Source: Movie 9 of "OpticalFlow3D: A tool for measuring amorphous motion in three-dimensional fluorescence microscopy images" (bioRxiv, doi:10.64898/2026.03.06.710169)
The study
The authors present software that calculates a 3D motion vector at every voxel of a fluorescence time-lapse (optical flow), without segmenting or tracking objects, and try it on samples from single cells to a whole embryo.

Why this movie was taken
It is the organism-scale example, looking inside the specimen. A Drosophila embryo, mounted at about stage 5 and filmed during gastrulation, expresses H2av::mCherry, which marks nuclei (grey, left). It was imaged by SiMView light sheet, one volume every 30 s for 45 min, with opposing camera views fused. Right: the same view coloured by flow along the anterior-posterior axis, from blue (towards posterior, 2.5 µm/min) to green (towards anterior, 2.5 µm/min); low-reliability voxels are masked out. Anterior is left, posterior right. Part one, after a title card, steps through increasing depth at a single time, 26:30. Part two holds the cut at 108 µm depth and runs over time. Clock MM:SS; grid spacing 50 µm.

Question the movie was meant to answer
Which way does the tissue move along the anterior-posterior axis inside the embryo, and how does this vary with depth, position and time?

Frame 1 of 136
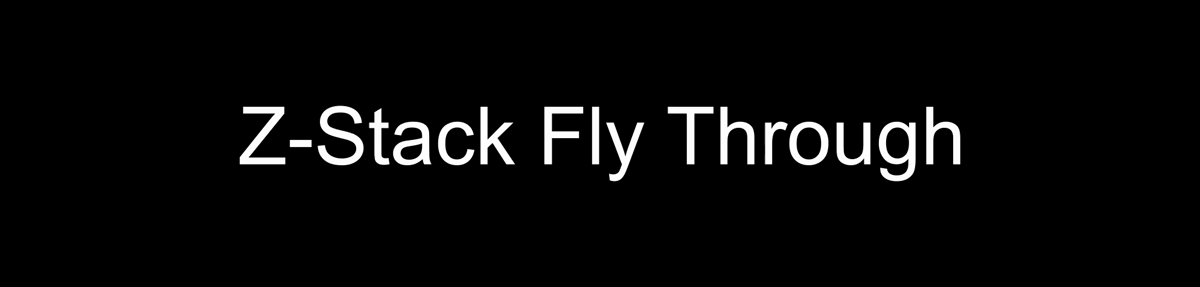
The Drosophila embryo at about stage 5 is a single epithelium of roughly 6,000 cells wrapped around a central yolk, made when membranes grow down between nuclei that had been dividing in a shared cytoplasm. Gastrulation then folds and stretches this sheet inside a rigid eggshell. In earlier work, apical myosin contraction drives ventral mesoderm and posterior midgut cells inward, a cephalic furrow forms behind the head, and the germband narrows by cell intercalation and lengthens along the anterior-posterior axis. As it lengthens, its posterior end is carried around the pole and forward along the dorsal side. Because the shell is closed and the yolk and cytoplasm barely compress, movement in one direction should be balanced by movement elsewhere, so opposite flows at different depths and positions are expected.

H2av::mCherry sits in chromatin, so the flow map will follow nuclei as a proxy for their cells; it will not report the myosin forces or the membranes directly. The first part freezes one moment, 26:30, and cuts progressively deeper, so changes there will be differences in position, not in time. This frame is only the title card: no embryo is visible yet, and its state cannot be judged.

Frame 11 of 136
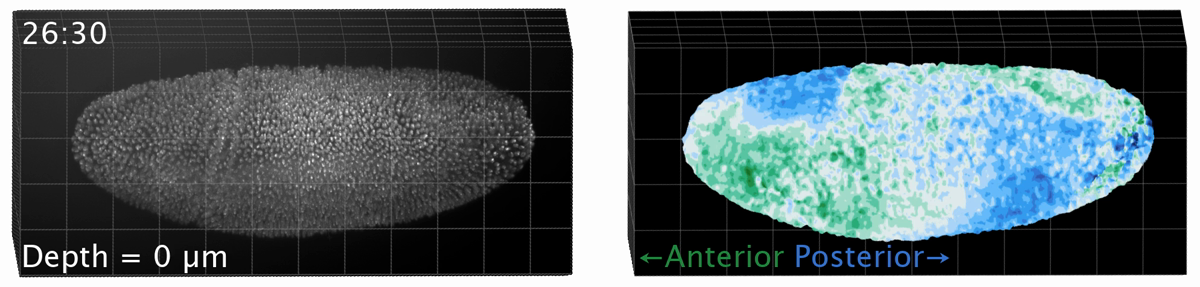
At 26:30 the surface epithelium is already in organised gastrulation flow. H2av nuclei across the posterior flank move toward the tail, fastest near the lower margin, while a strip along the opposite margin moves headward. This fits early germband extension: converging ventrolateral cells probably push backward while dorsal tissue, together with the posterior midgut primordium, is carried forward. That would make the lower side ventral, an orientation inferred from the flow.

The anterior half runs the opposite circulation, with lower cells moving toward the head and an upper patch moving toward the tail. Such paired counter-rotating flows are known from other gastrulating embryos, and they suit a closed sheet with little room to expand. The tailward patch ends abruptly against headward trunk tissue about a third of the way along, where nuclei form a faint transverse line. Tissue converging there probably feeds the cephalic furrow, but motion into the embryo is not coded here.

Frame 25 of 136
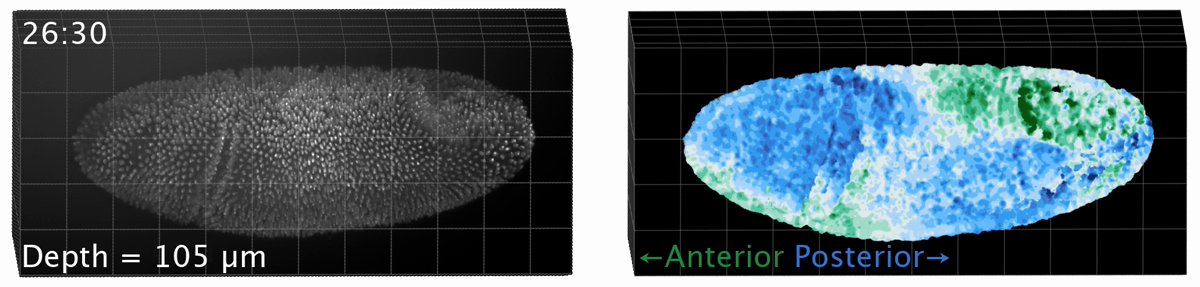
Cutting away the near flank exposes the inner face of the far one at this same moment, and its flow differs. Beneath the head flank, where surface nuclei moved headward, tailward motion first shows through near the furrow at about 45 µm and dominates by 82–90 µm, leaving headward flow mainly along the ventral margin. Once exposed, the pattern barely changes with further depth up to 105 µm, so it is mainly the opposite epithelium seen across the yolk, which carries few nuclei, rather than a return flow of the yolk itself.

The dorsal posterior interior moves headward, strongest at 90–105 µm in a sharply bounded crescent, beside a pocket among the H2av nuclei. This is probably the posterior midgut invagination, pushed forward as germband cells below still move tailward. Its place near the midplane strengthens the ventral-down orientation.

The transverse line is now an oblique double row of nuclei, supporting a cephalic furrow. Opposing dorsal streams converge behind it, so material there probably turns inward, sideways or ventrally.

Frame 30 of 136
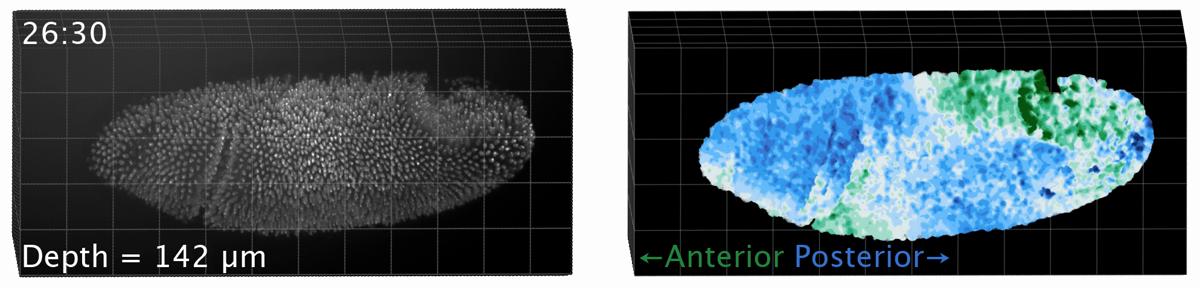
These deeper cuts, still at 26:30, mostly leave the far flank in view rather than new interior. The same H2av nuclei and the same flow boundaries persist from 105 to 142 µm while only the embryo's rim is pared away, because yolk offers few nuclei to follow. The two head flanks therefore differ, and roll is the likely reason. In the companion surface movie of this embryo, ventral-moving and dorsal-moving tissue meet about four-fifths of the way down the near face during ventral furrow formation, so the ventral midline is turned toward the viewer and the far flank is dorsolateral. That leaves little need to invoke true left-right asymmetry. Much of the headward strip belonged to the ventral head margin, since it shrinks as that margin is removed.

The dorsal posterior pocket now cuts the outline as a notch, with the fastest headward tissue on its anterior side. This supports a real infolding, probably the posterior midgut invagination, extending past the midplane. A small ventral nick where the nuclear double row meets the edge likewise supports a cephalic furrow that indents the epithelium.

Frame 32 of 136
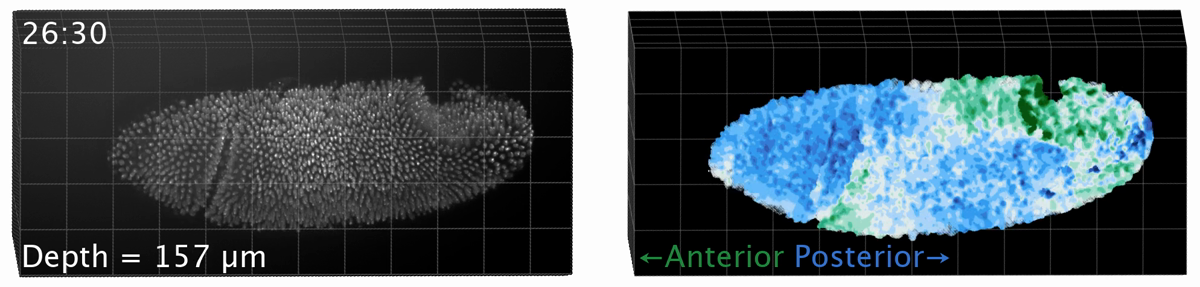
The far flank shows the same flow as in the last cuts, since this is still 26:30 and only about 15 µm more has been removed. What the extra depth adds concerns the cephalic furrow. The double row of H2av nuclei now borders a clearer dark cleft running to the ventral margin, as expected if the cut is paring away cells tucked into a fold. The slow, patchily headward motion beside the ventral furrow shrinks with them, so it belonged partly to cells nearer the midplane, probably including some on the fold's inner walls.

On this flank, cells on both sides of the lateral furrow move tailward together, so the fold is being carried as well as deepened. Only ventrally does tailward head tissue meet headward trunk tissue at the cleft. That qualifies my earlier idea that dorsal convergence feeds the furrow: axial convergence lies at it ventrally, but well behind it dorsally.

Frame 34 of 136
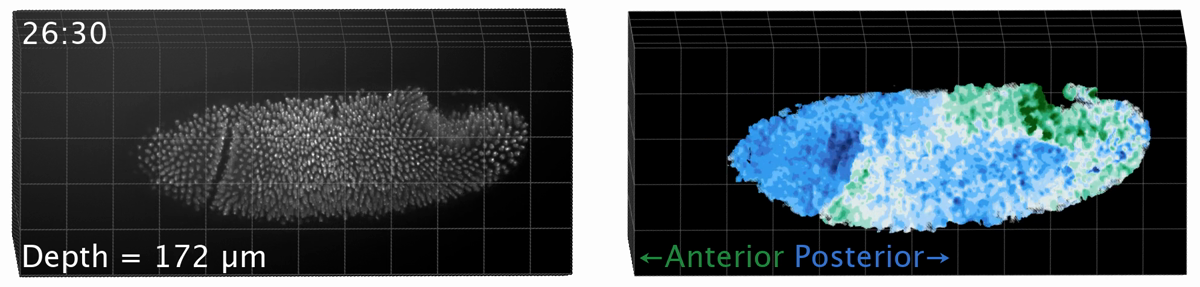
Still at 26:30, the cut is now close to the far flank's surface, and the head cells drive tailward into the cephalic furrow more strongly than deeper tissue suggested. As overlying fold cells are cut away, the fastest tailward motion on this flank appears at the lateral part of the cleft, then drops sharply to slow, mixed motion in the trunk just behind. So my last note understated lateral convergence: both sides move tailward, but the head side moves faster, which should press tissue into the fold. The cleft holds few H2av nuclei, so the peak speed there is less certain than the drop.

A narrow nick also emerges in the dorsal margin at mid-trunk, close to where tailward and headward dorsal cells meet. It may be an early dorsal transverse fold, known in other embryos between the cephalic furrow and posterior midgut, and would give that converging tissue somewhere to go. Elsewhere the flow pattern persists.

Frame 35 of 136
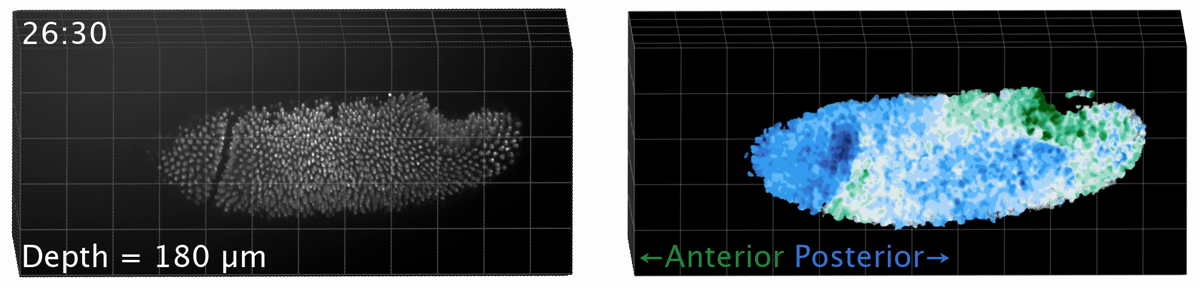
The embryo has not advanced, since this is still 26:30. The extra 8 µm removes mostly rim: the head loses most because its cell layer tapers toward the anterior pole. Across much of the remaining flank we see the same H2av nuclei again, so the unchanged flow there is not independent confirmation.

The cephalic furrow still runs as a narrow, nucleus-poor cleft across this flank, so it is a lateral fold as well as a ventral one. Fast tailward motion beside it, and headward trunk cells just behind its ventral part, still indicate tissue converging on the fold.

At the posterior dorsal notch, a small piece of the outer lip is now isolated by the cut while the fast headward tissue persists. The midgut pocket therefore reaches well onto this flank, as expected if the embryo is rolled with its dorsal side turned this way. The mid-trunk dorsal nick no longer stands out clearly from a ragged margin, leaving my dorsal-fold suggestion tentative.

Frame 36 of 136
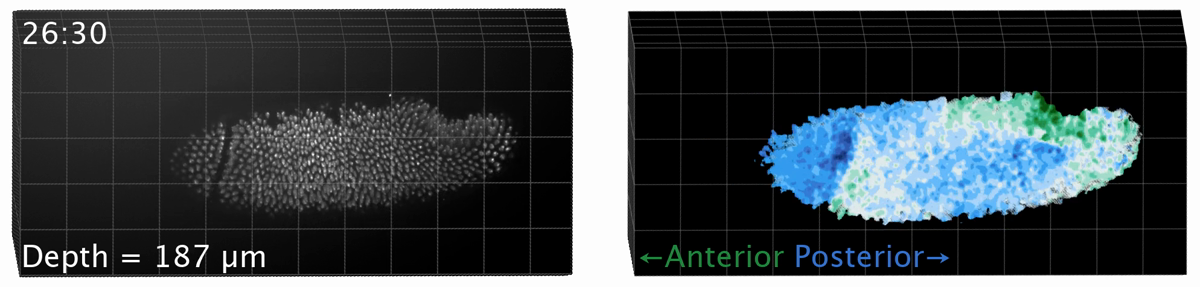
The embryo is still at 26:30, so this cut only peels another 7 µm from the far flank, and the main pattern holds: head cells move tailward against slow or weakly headward trunk cells along the cephalic furrow. The fastest tailward patch narrows and loses much of its dorsal part, leaving its peak more ventrolateral. Some of that speed therefore belonged to the layer just removed, probably cells already tucked into the fold, while the rest lies nearer the surface on the head side. Cells being drawn inward as the head pushes back would explain this, though few H2av nuclei mark the cleft, so speed there remains uncertain.

At the posterior dorsal side, the isolated piece of outer lip is gone and the notch is shallower, while headward motion continues beside it. The cut is probably nearing the lateral edge of the midgut pocket, where the fold merges into the surface epithelium.

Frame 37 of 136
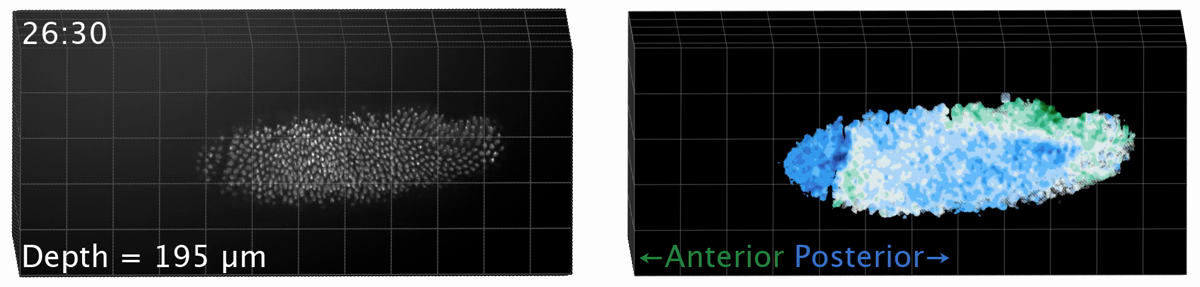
The embryo is still at 26:30, and this cut 8 µm further on shows the cephalic furrow as a true groove between head and trunk. Empty gaps now open along it from the dorsal and ventral margins, leaving tissue continuous only mid-flank. This is what an inward fold predicts: near the margins the cut has removed the cells tucked beneath the groove, while mid-flank, where the surface curves further away, those cells remain.

The fastest tailward motion shrinks toward that remaining bridge, supporting the idea that much of it belongs to fold cells. Dorsolaterally, a thin strip behind the gap also moves fast, so the speed drop there lies just behind the groove. This corrects my placing of the peak only on the head side: both lips probably shift tailward against slower trunk cells. Ventrally, the contrast still falls at the groove itself.

The posterior dorsal notch has almost flattened, consistent with the edge of the midgut pocket.

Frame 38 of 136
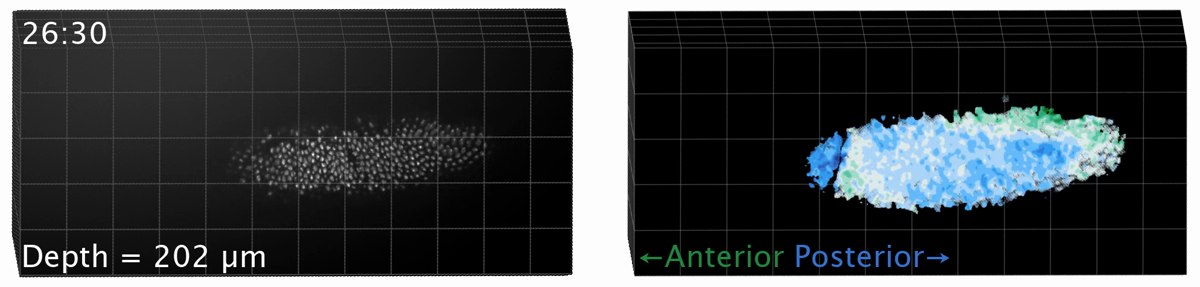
The embryo is still at 26:30, and this cut, 7 µm further out, nearly separates head from trunk along the cephalic furrow. Only a thin bridge of tissue remains mid-flank, as expected if the cut has now passed almost the whole floor of the groove, although masking of this nucleus-poor cleft could exaggerate the gap.

With the lips better separated, the fastest tailward motion lies mainly on the head side, at the bridge. The trunk lip carries a thinner, slower tailward strip, and just behind it cells are nearly still or, ventrally, weakly headward. That refines my last note: both lips shift tailward, but the head lip leads, so tissue is probably being compressed into the fold as well as carried along.

The head piece shrinks because its cell layer tapers toward the pole. Posterior-dorsal cells still move headward although the notch is no longer distinct, so that flow extends into the surface epithelium beyond the midgut pocket.

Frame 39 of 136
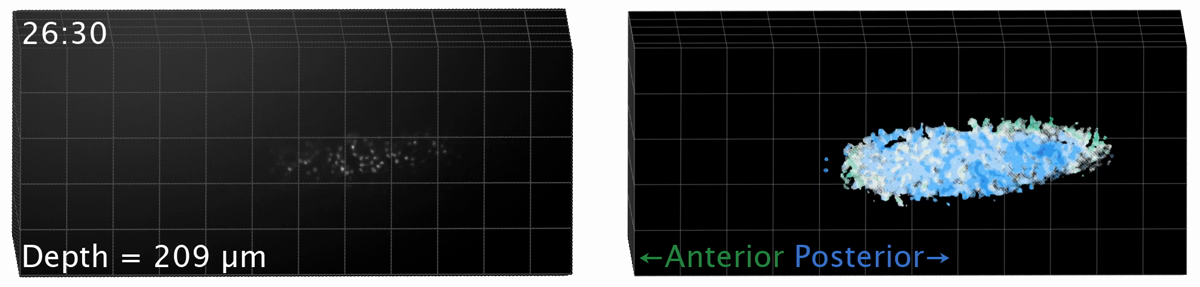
The embryo is still at 26:30, and this last 7 µm leaves little more than the outermost skin of the trunk flank. H2av nuclei are now few and dim, so the cut is probably passing through their outer edges, and the flow here partly repeats the layer just beneath.

Apart from two specks, the head side of the cephalic furrow is gone, because the head's cell layer curves away sooner than the trunk's. The thin tailward strip on the trunk lip is gone too, leaving slow to weakly headward cells at the trunk's front edge. My statement that both lips shift tailward therefore fits the shoulder cells rounding into the groove, probably carried with the fold, better than the trunk surface just behind them.

Most of the flank still moves tailward, as expected for the extending germband, while the headward dorsal-posterior band thins to a fringe, so it lies mainly on the more dorsal curve already cut away.

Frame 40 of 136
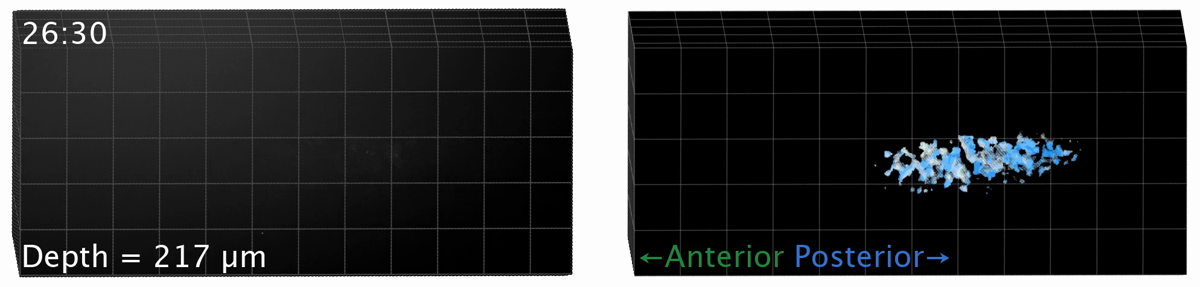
The cut has now all but left the embryo. It is still 26:30, but 8 µm further out almost no H2av nuclei can be made out, so only the most outward-bulging part of the trunk flank, or blur from its nuclei, still gives flow. The epithelium is surely continuous here: the ragged holes in the map mark places with too little chromatin signal for reliable motion, not gaps between cells.

What survives is almost all tailward, with slow patches mixed in. That agrees with the germband flow seen on this flank in the deeper cuts, but adds little independent evidence. The headward dorsal-posterior fringe and the slow cells at the trunk's front edge have both dropped out, which supports placing them on tissue curving away from the flank's widest point. The finer speed differences between patches are probably too weakly supported to read as differences between cells.

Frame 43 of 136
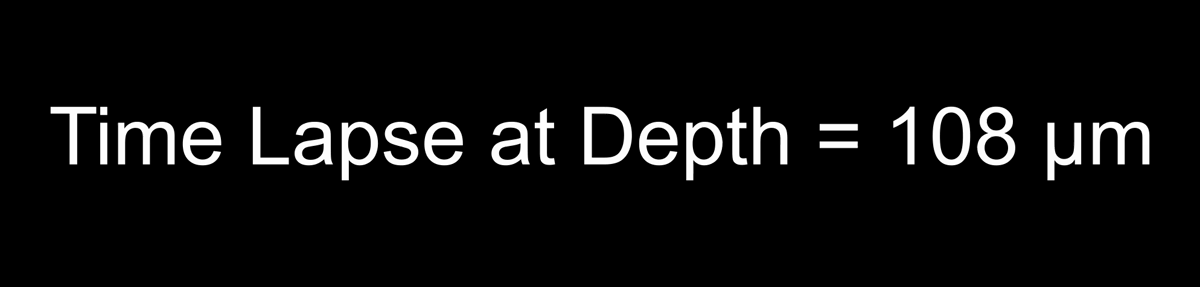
The depth series has now passed out of the embryo: no reliable nuclear motion remains at 224 or 232 µm, so the far flank's outermost H2av nuclei lie close to 217 µm. The embryo itself has not changed, as all these cuts show 26:30, and this title card carries no tissue.

The coming time series holds the cut at 108 µm, near the midplane. There, the 26:30 cuts passed through the cephalic furrow and the headward-moving posterior dorsal pocket, with the inner face of the far flank visible behind.

Time can now test what a single moment could not. If the pocket is the posterior midgut invagination, it should deepen and travel forward along the dorsal side while germband cells below move tailward. If head and trunk tissue feed the cephalic furrow, convergence should accompany its deepening. Order of onset may suggest which movement drives which, but cannot prove it.

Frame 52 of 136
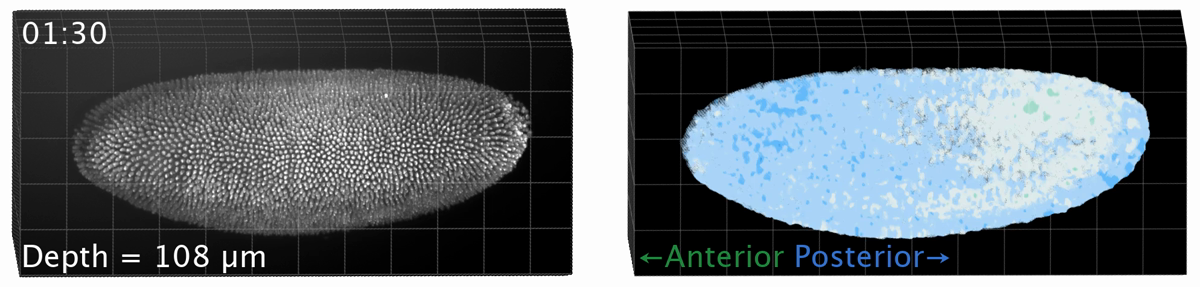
At 01:30 the embryo is still a smooth, unfolded shell. H2av nuclei form an even lattice across the inner face of the far flank, with no cephalic furrow or posterior dorsal pocket, so both structures seen at 26:30 arise within this recording. This suits an embryo finishing cellularization, though membranes are not labelled. The nuclei clustered at the posterior tip are probably pole cells, still at the pole, where they would sit before the midgut primordium carries them forward.

Motion is slow: most of the head and trunk drift weakly tailward, somewhat faster dorsally in the head, while much of the posterior flank is nearly still. Tailward head motion meeting a slower posterior might mean slight early compression or sideways flow, but a small shift of the whole embryo could contribute. The opposed streams and sharp boundaries of 26:30 are absent, so they are products of gastrulation rather than permanent features of the tissue.

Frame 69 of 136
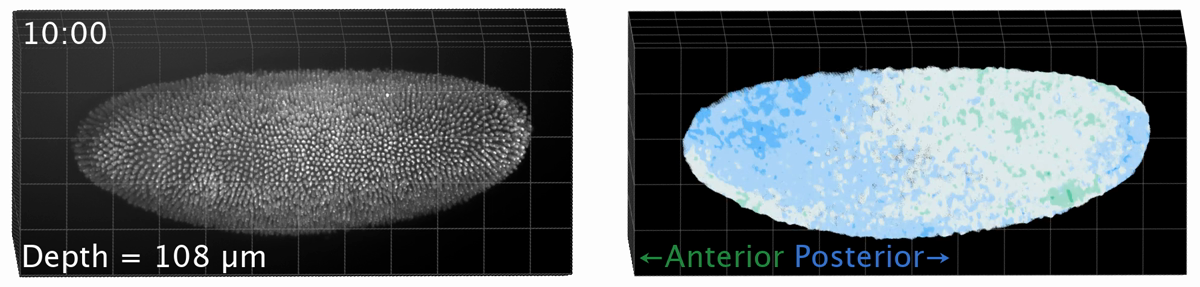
The embryo is still an unfolded sheet, but its slow drift is resolving into a regional flow before any fold appears. Dorsal head cells speed up tailward, while tailward drift fades through much of the trunk and, from about 04:30, dorsal-posterior cells move weakly and patchily headward. Nuclei followed directly show a smooth gradient on the dorsal side, from about 0.5–0.8 µm/min tailward in the head, through near rest in mid-trunk, to about 0.5–0.9 headward in the posterior, and much weaker motion ventrally. A bright spot that does not move with the tissue drifts only 0.15 µm/min, so a rigid shift cannot explain this.

This matches the flow of nuclei from both poles toward the dorsal middle known from other embryos late in cellularization (PMC1794437). The convergence is broad, so although its slowing edge lies roughly 40% along the embryo by 10:00, it is not specific to the future cephalic furrow, and no groove shows there.

Cells at the posterior tip move faster tailward for several minutes, then slow by 10:00, when a small headward patch appears at the posterior ventral margin. The tip's motion may reflect early reshaping of the midgut primordium, but no pocket is visible and the pole-cell cluster has barely moved.

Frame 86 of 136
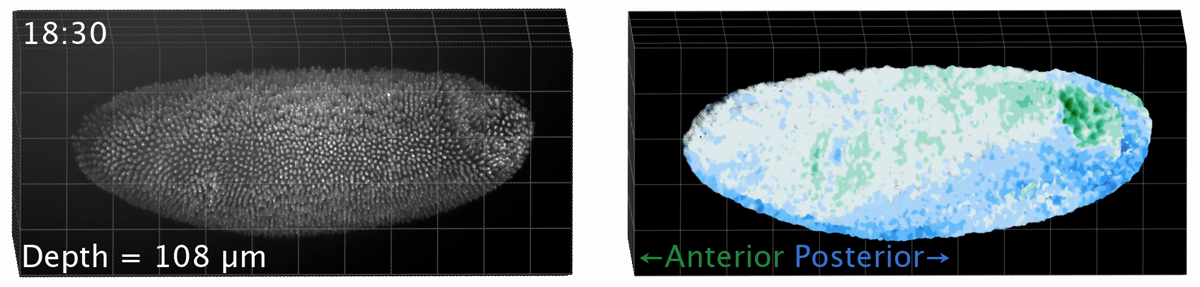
The embryo passes from pre-gastrulation drift into midgut folding and early germband extension. Headward motion spreads along the posterior ventral margin, peaks around 14:00–15:30, and by 18:30 gives way to tailward flow, while ventral cells further forward move tailward throughout. Convergence from both ends suits a ventral furrow shortening lengthwise. The furrow itself lies outside this cut, but the companion surface view shows flank tissue converging ventrally from about 11:00.

From about 13:00 a dorsal-posterior spot moves headward, then widens and quickens. H2av nuclei outline a growing pocket there by 15:30–17:00. Cells just in front initially move tailward, toward it, as expected if constricting midgut cells draw neighbours to the rim; by 18:30 those further forward have turned headward. Lateral tailward flow strengthens around 17:00 and reaches the ventral side, so germband extension follows the pocket's onset, the order also seen in other embryos (PMC4636290).

The head nearly stops. Small headward patches flank the future cephalic furrow, and by 18:30 a short line of crowded nuclei with tailward motion lies between them, so folding has probably begun there, though no continuous cleft shows. The earlier weak dorsal headward motion lapsed by 13:00–14:00, so it was not the start of this flow.

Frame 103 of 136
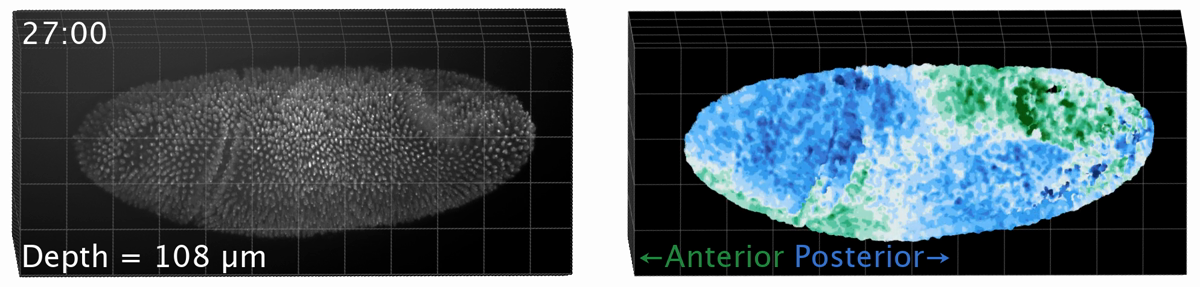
The embryo now assembles the full opposed circulation, in steps. By 20:00, headward motion extends from the midgut pocket into the dorsal cells ahead of it while germband cells below speed tailward. The pocket's front edge advances roughly 40–50 µm by 27:00, mostly after 21:30, supporting a posterior midgut invagination carried forward by an extending germband, probably helped by its own folding. Germband nuclei followed one by one reach about 6–7 µm/min at 25:00–27:00, several times the map's value, so the map gives direction better than speed.

In the head, folding comes first. H2av nuclei resolve into the cephalic furrow's double row at 19:30–20:30, between the small headward patches, while head cells are almost still. Head cells surge tailward only from about 21:30, and ventral cells around the furrow turn headward by 23:00–24:00. Other work shows the furrow's initiator cells generate tension themselves (PMC12527948), so it may help start this stream; return flow could add to it.

From 20:00–21:00 lateral trunk nuclei also slide abruptly ventrally, about 40 µm by 27:00, a movement this axial map cannot code. Mesoderm invagination pulling on the flank and convergence of the germband are likely causes. Cells caught between the two dorsal streams are thus at least partly carried ventrally as they are compressed.

